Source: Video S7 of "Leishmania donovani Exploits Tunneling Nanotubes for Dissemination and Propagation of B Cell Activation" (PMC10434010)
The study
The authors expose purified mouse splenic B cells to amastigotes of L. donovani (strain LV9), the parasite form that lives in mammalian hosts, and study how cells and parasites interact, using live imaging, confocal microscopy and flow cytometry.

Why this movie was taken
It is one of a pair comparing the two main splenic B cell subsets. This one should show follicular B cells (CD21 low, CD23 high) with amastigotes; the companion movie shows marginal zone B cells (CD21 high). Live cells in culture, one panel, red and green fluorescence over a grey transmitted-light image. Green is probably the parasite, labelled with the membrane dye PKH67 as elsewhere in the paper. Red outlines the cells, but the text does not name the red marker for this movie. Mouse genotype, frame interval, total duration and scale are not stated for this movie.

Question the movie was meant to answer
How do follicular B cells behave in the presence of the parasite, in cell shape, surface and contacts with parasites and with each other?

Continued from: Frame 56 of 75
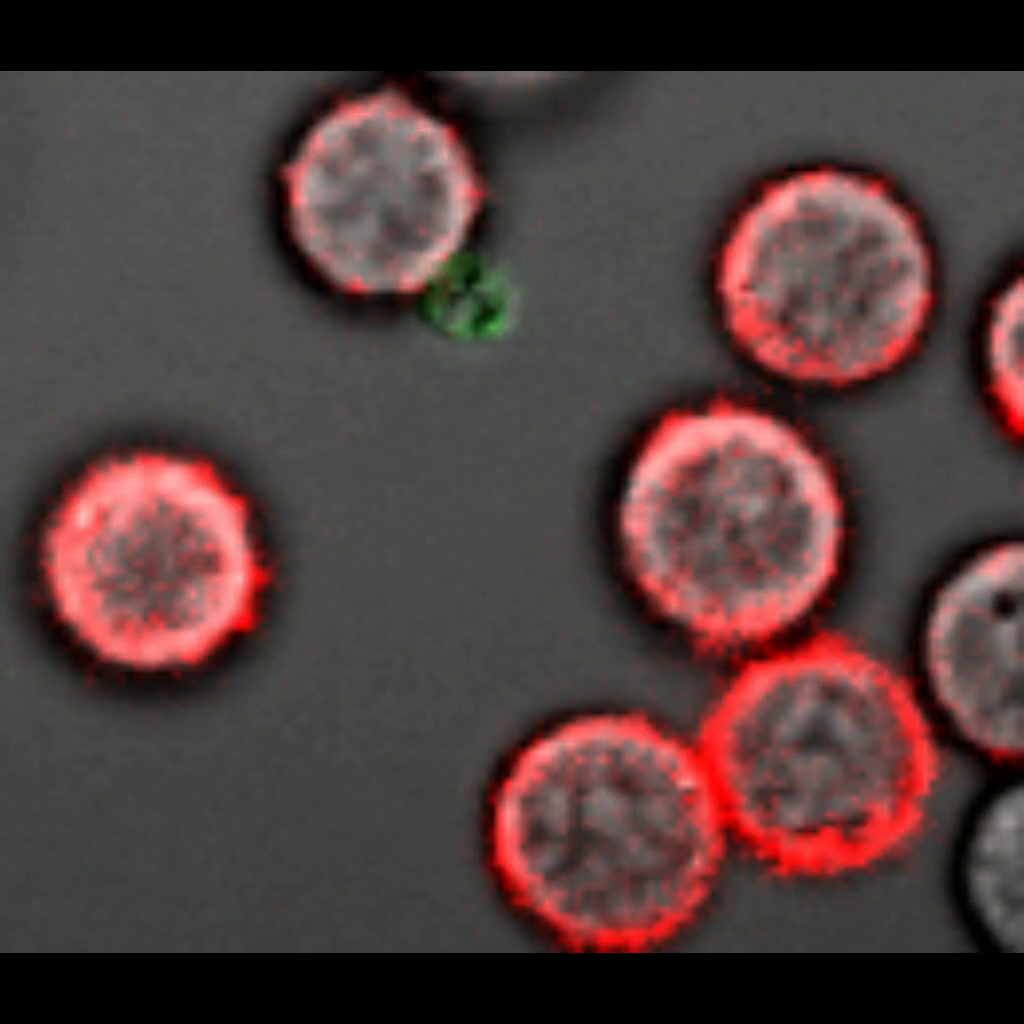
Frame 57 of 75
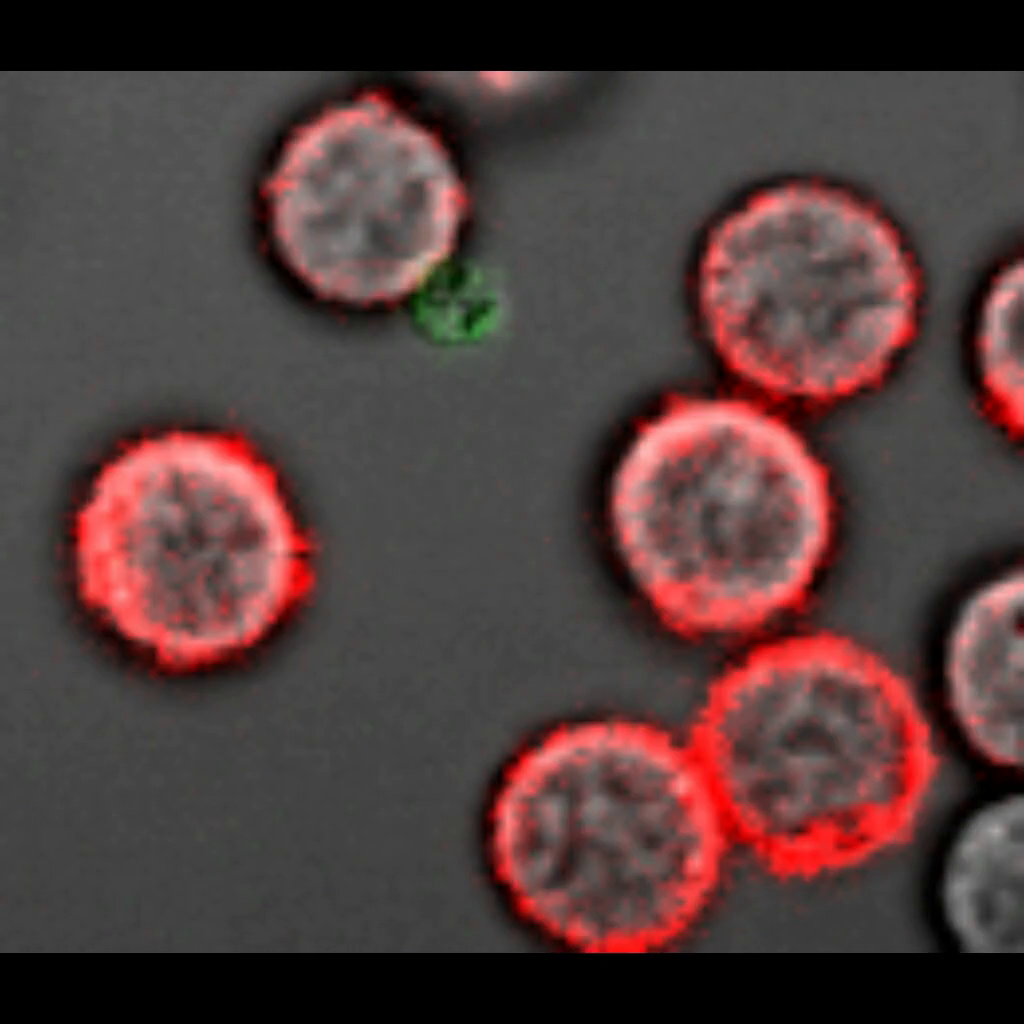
The follicular B cells exchange one weak contact for another while the amastigote stays bound. The upper neighbour moves down until its edge meets the cell above the joined pair, with a thin marker-rich bridge between them. That cell shifts slightly upward, and its newly re-formed contact with the pair's upper member thins to little more than a small corner. Adhesion between these cells therefore remains easily broken, except within the pair.

The isolated cell reverses direction and moves toward the group, keeping the projections on the side facing it. These shift slightly around the rim, so slight rolling is likely. Marker broadens on the opposite side, which could mean front-rear polarity, but the cell stays round without a lamellipodium, so tilt or passive drift is as likely.

The weakly labelled cell carries its parasite along with almost no swing, and most of its scattered points keep their places, so rocking has paused. The parasite remains outside, uncupped.

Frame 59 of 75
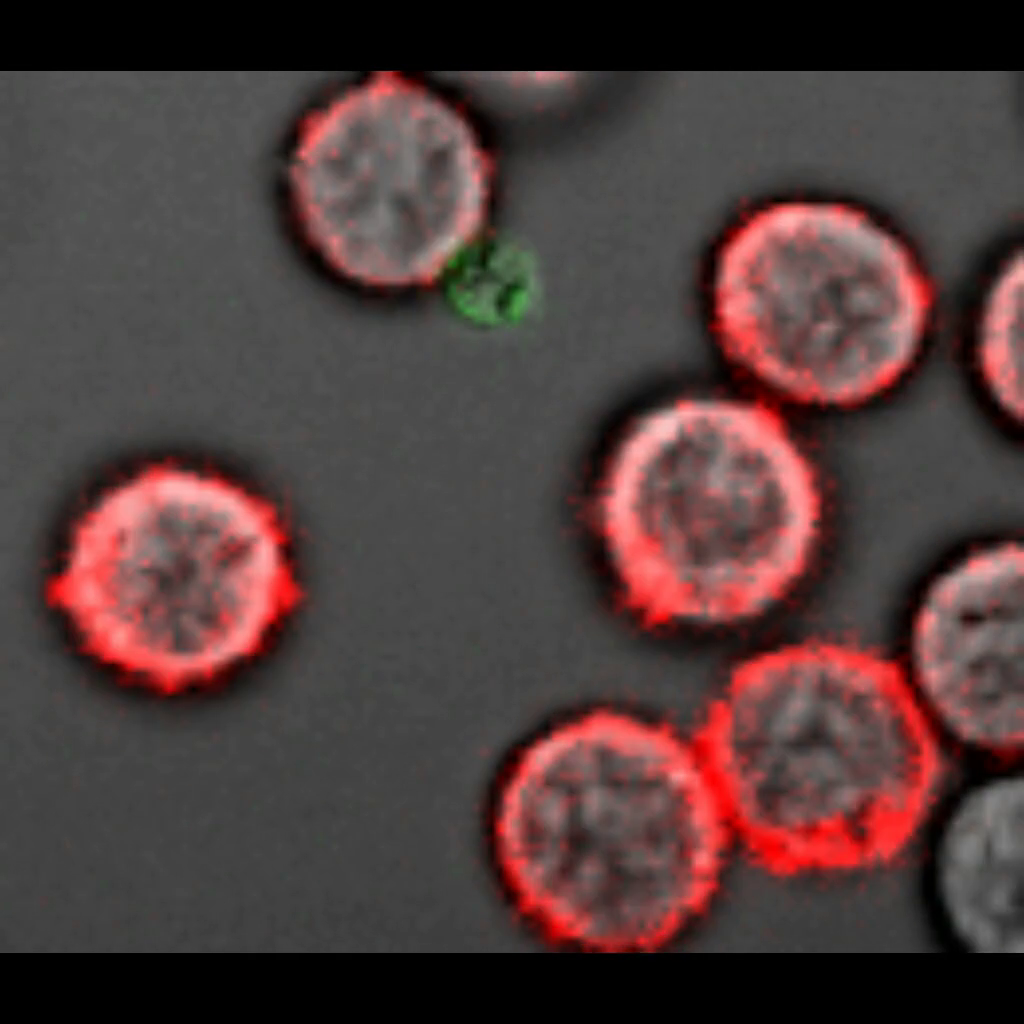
The follicular B cells keep trading weak contacts, while the amastigote's attachment holds. The cell above the joined pair first moves down with its upper neighbour and meets, or nearly meets, the pair's upper member. It then pulls back, leaving a clear gap there, but stays close to its upper neighbour, with a marker-rich corner facing it. Its broad marker band meanwhile gathers into a blunt point on the lower flank, probably a membrane fold pushed out by cortical actin. The pair's upper member becomes more angular as another weakly labelled B cell closes in and abuts it; contact may be pulling on its cortex.

The isolated cell smooths partly, then shows points on opposite sides while drifting slightly away. Projections in opposing directions weaken the front-rear polarity I considered and favour ruffling, with some tilt possible.

The parasite keeps nearly the same position on its host's lower flank as both travel, so rocking remains paused. It is still outside, with no cup.

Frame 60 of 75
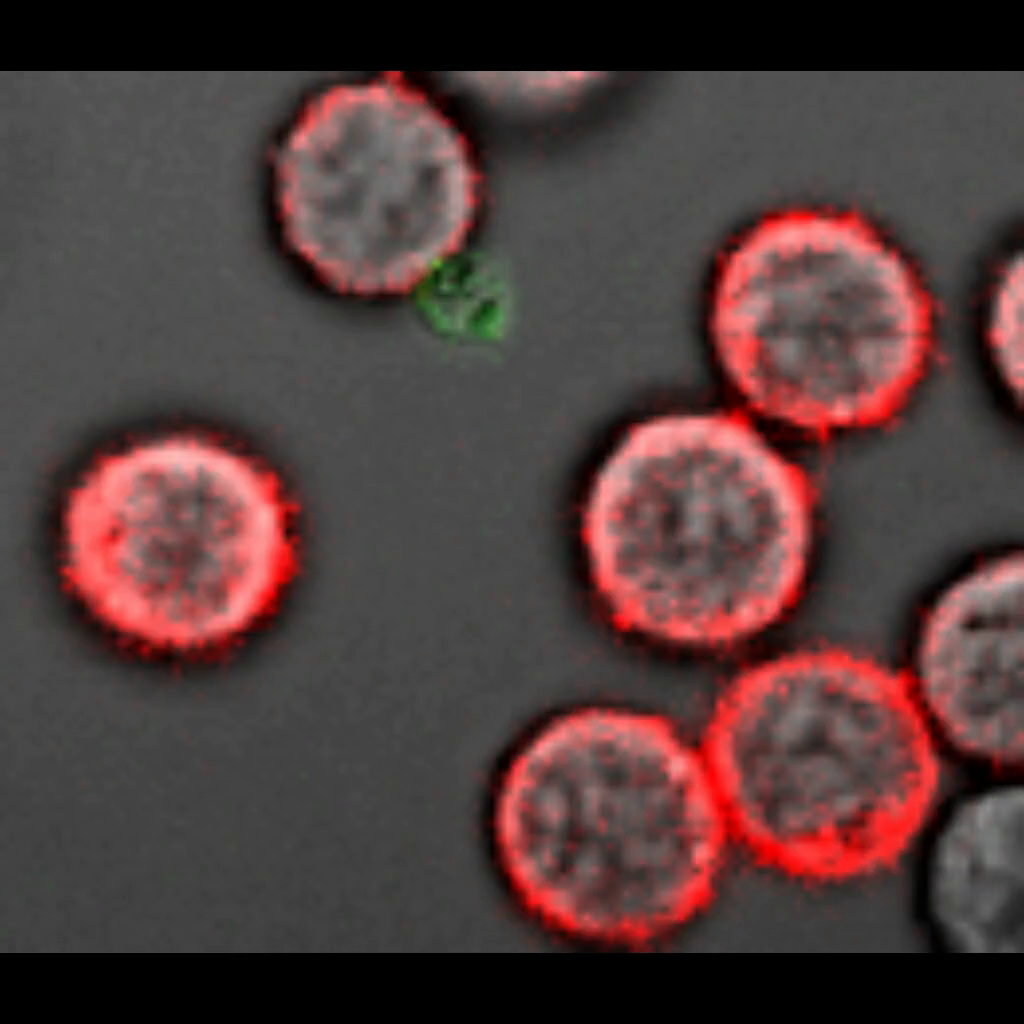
The follicular B cells draw in most of their projections within one frame, while one weak contact holds. The isolated cell loses both opposing points as it moves back up toward the parasite-bearing cell, and the cell above the joined pair reduces its blunt flank point to a small remnant, both consistent with brief ruffles sinking into the cortex, though tilt could contribute. That cell and its upper neighbour move down together, still linked by a marker-rich corner, so this adhesion survives a shared shift. Next to the corner, the neighbour puts out a tiny point and the lower cell's flank thickens, perhaps the start of a second tether, but a gap remains between them.

The pair's upper member becomes rounder although the weakly labelled cell still abuts it, which weakens my idea that contact was pulling on its cortex.

The amastigote travels with its host and swings slightly toward its underside, so gentle rocking may have resumed. Its fainter, more angular outline is probably focus or tilt; it remains outside, uncupped.

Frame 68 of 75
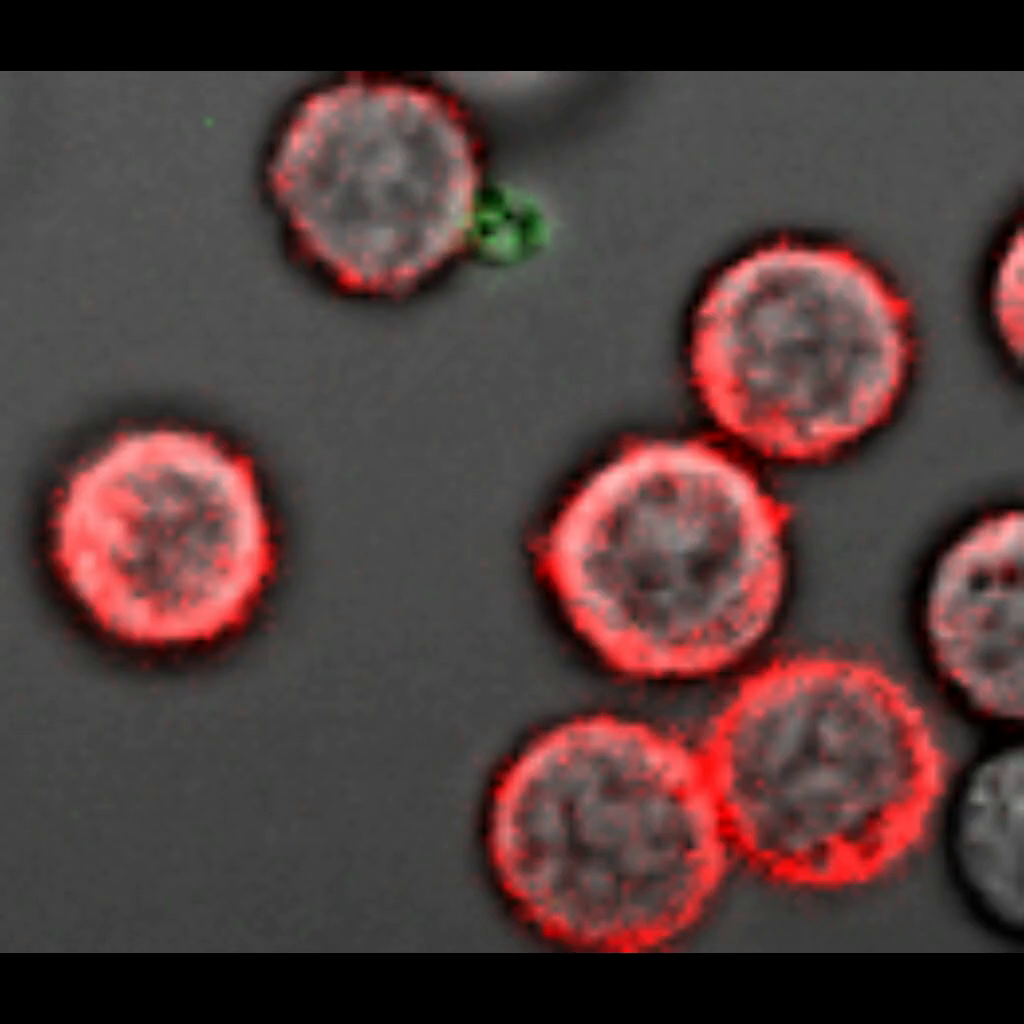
The amastigote swings about 35° up its host B cell's lower flank while the host barely travels. Whole-cell rolling explains most of this: the texture of the host's interior turns the same way by about 25°, and half of the swing comes in one early step in which cell and parasite turn equally far. A marker-rich point appears at the bottom of the host's rim only at the end of that step and then stays near the same place, when the host turns little. The remaining small difference could be a slight pivot at the contact or simply tilt. The parasite ends close to the rim, with slight signal overlap but no cup; its smaller outline is probably focus or orientation, not uptake.

The cell above the joined pair loses its corner-like bridge to its upper neighbour, then nearly touches it again. Meanwhile its marker gathers at its underside into a blunt tip that meets, or nearly meets, the pair, before two opposing flank points make it angular. Such shifting sites fit cortical ruffling better than polarity. The weakly labelled cell beside the pair detaches, while the pair and its marker patch persist. The isolated cell raises a low bump, then smooths.

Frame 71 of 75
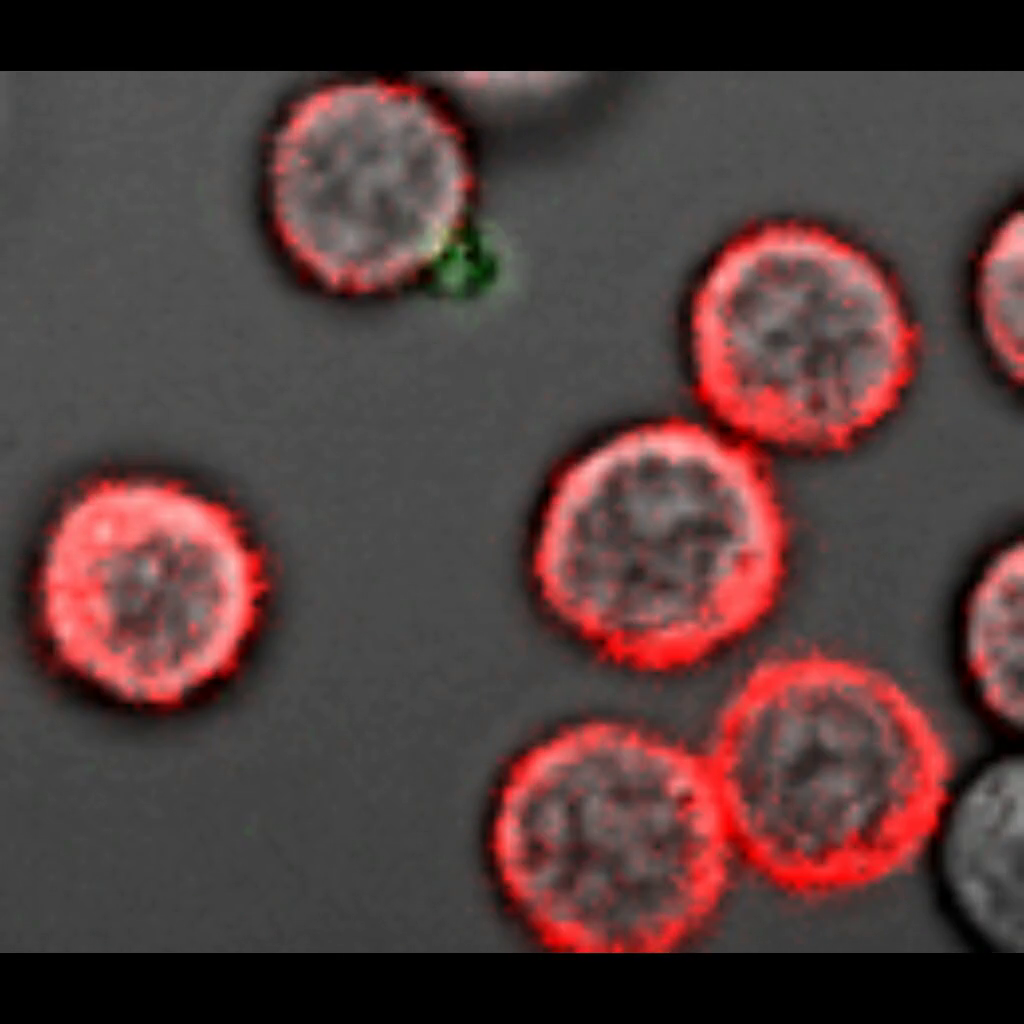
The amastigote swings back down its host B cell's lower flank by about 20°, reversing its recent climb, so its position seems to be rocking rather than progressing in one direction. The host's marker-rich point fades early, but the texture of its interior turns back by nearly the same angle, so the cell is again rolling with the parasite fixed to it. Slight signal overlap persists at the contact, but there is no cup, so the parasite remains attached outside.

The cell above the joined pair loses its two opposing points and moves away from the pair, opening a clear gap, while its marker thickens at the underside. It touches its upper neighbour, parts, then meets it again, another reversible contact. In the pair, the persistent patch pushes out as a blunt bulge, then sinks back to a thinner band.

The isolated cell drifts farther away and becomes briefly angular. Its darker centre, probably nucleus, sits off-centre toward the group, with marker broader opposite. That could be polarity, but tilt is as likely without a lamellipodium or uropod.

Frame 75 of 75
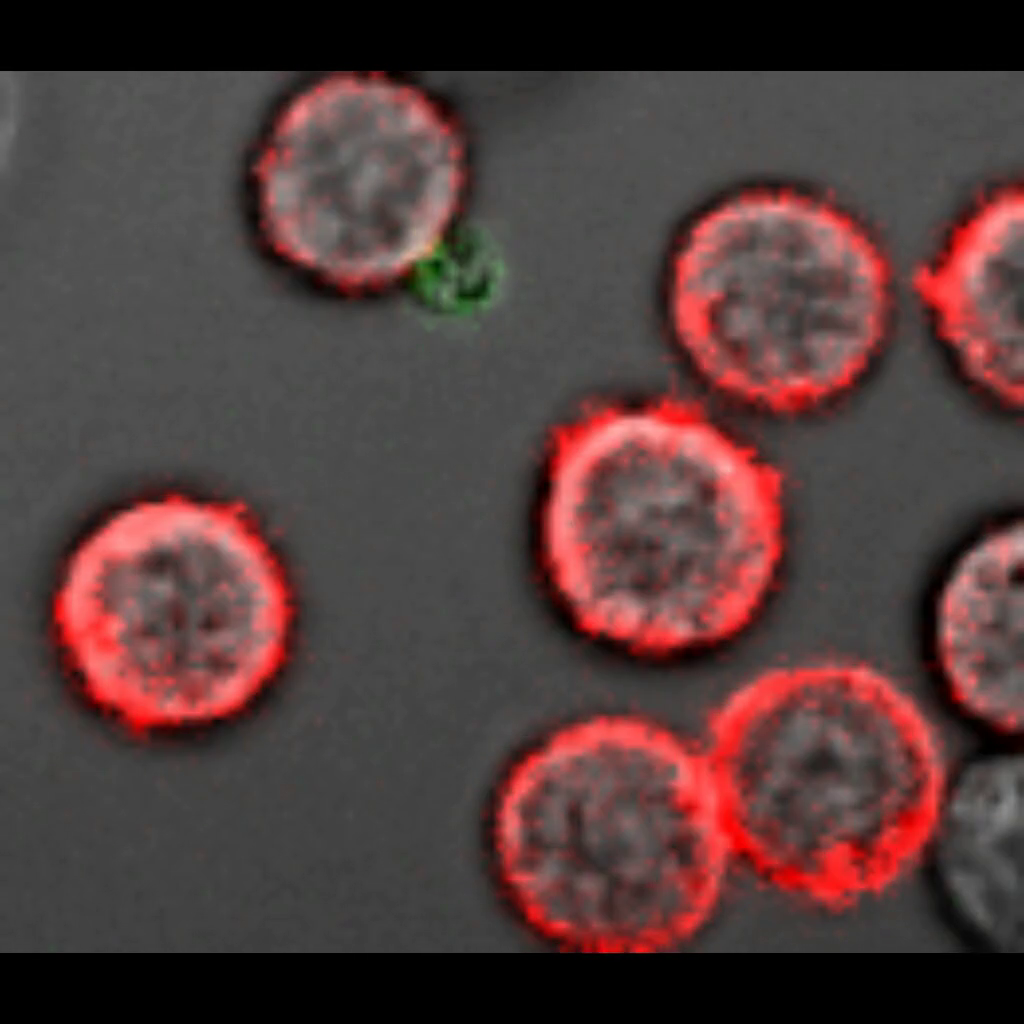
The follicular B cells end the movie still ruffling and trading weak contacts, with the amastigote bound outside its host. The cell above the joined pair briefly keeps a thin, marker-rich bridge to its upper neighbour, then the two separate as the neighbour moves away. It ends with several small points on its upper side and flank, without a leading edge.

A further B cell beside that neighbour gathers marker into a bulge, which sharpens over two frames into a blunt point toward the neighbour. A gap remains, so this is probably an actin-driven fold rather than a tether. In the pair, the persistent patch thickens again while the contact holds.

The isolated cell drifts away, then returns, and its darker centre becomes more central, which weakens the polarity I considered and favours tilt.

The parasite travels with its host, dipping slightly at the end. Across this movie, adhesion lasts without visible uptake, and surface activity is not directed at the parasite.

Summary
Follicular B cells are small lymphocytes that sample antigen through surface receptors. Here they meet one amastigote, probably labelled with PKH67 (times are frame numbers, as the interval is not given). At frame 1 the cells are round and only slightly uneven, and the parasite touches or nearly touches a weakly labelled B cell. By frame 9 the two travel together, and they remain together to frame 75. The parasite swings around the rim, up by about 40° (frames 9–14), to the underside by frame 32, and up and back between frames 60 and 71. The host's interior turns with it, so the cell rolls to and fro with the parasite held at one adhesive patch. No cup or uptake appears.

The other B cells raise and withdraw small, marker-rich projections (frames 23–28, 37–48 and 52–75), probably actin-driven ruffles. Most B cell contacts form and break repeatedly, but the lower pair, which closes a narrow gap by frame 8, then stays joined. The cells remain round, so much of their movement may be passive drift and rolling.

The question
The movie answers this partly. Follicular B cells stay round, without sustained polarity or spreading, and their surfaces ruffle locally and briefly (frames 23–28, 47–48 and 75). One B cell keeps an amastigote attached outside its rim from frame 9 to frame 75, with no visible engulfment and no marker build-up at the contact. In other work, naive follicular B cells formed cups around beads coated with antibody to their receptor [PMC6123646], so the receptor is probably not strongly engaged here. Contacts between B cells are mostly weak and reversible (frames 57–60 and 68–75), except in the lower pair, so no growing cluster forms. Projections arise mainly on cells not touching the parasite, and a resting B cell line ruffles without antigen [PMC11502673], so parasite contact is not needed for them. With one parasite, no parasite-free control and one focal plane, the movie cannot show whether the parasite changes B cell behaviour, or how marginal zone cells differ.

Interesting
First, one B cell in the joined pair keeps a marker-rich patch at nearly the same site from frame 1 to frame 75, while it bulges and flattens. The cell itself hardly turns. The patch could be a membrane reserve, a stable pole or a cap, perhaps induced by labelling. I am confident that it persists, but not what it is. Actin and B cell receptor imaging with a non-crosslinking label would test this.

Second, the parasite changes angle because its host rolls. The turns match frame by frame, as in frames 28–32, where both turn about 45°, and frames 68–71, where both turn about 20°. This points to a contact that resists sliding. I am confident of the rolling, but not of what drives it or which molecules hold the contact. A small excess swing between frames 60 and 68 leaves room for slight pivoting. Fast three-dimensional imaging with surface beads, actin inhibition and receptor blocking could test this.

Third, the parasite's host is weakly labelled, while strongly labelled neighbours stay free. This may be chance, or marker level may track binding capacity. Other weakly labelled or unlabelled cells at the edge of the field carry no visible parasite, which favours chance. With one event, confidence is low. Flow cytometry could compare marker level and parasite binding across many cells.

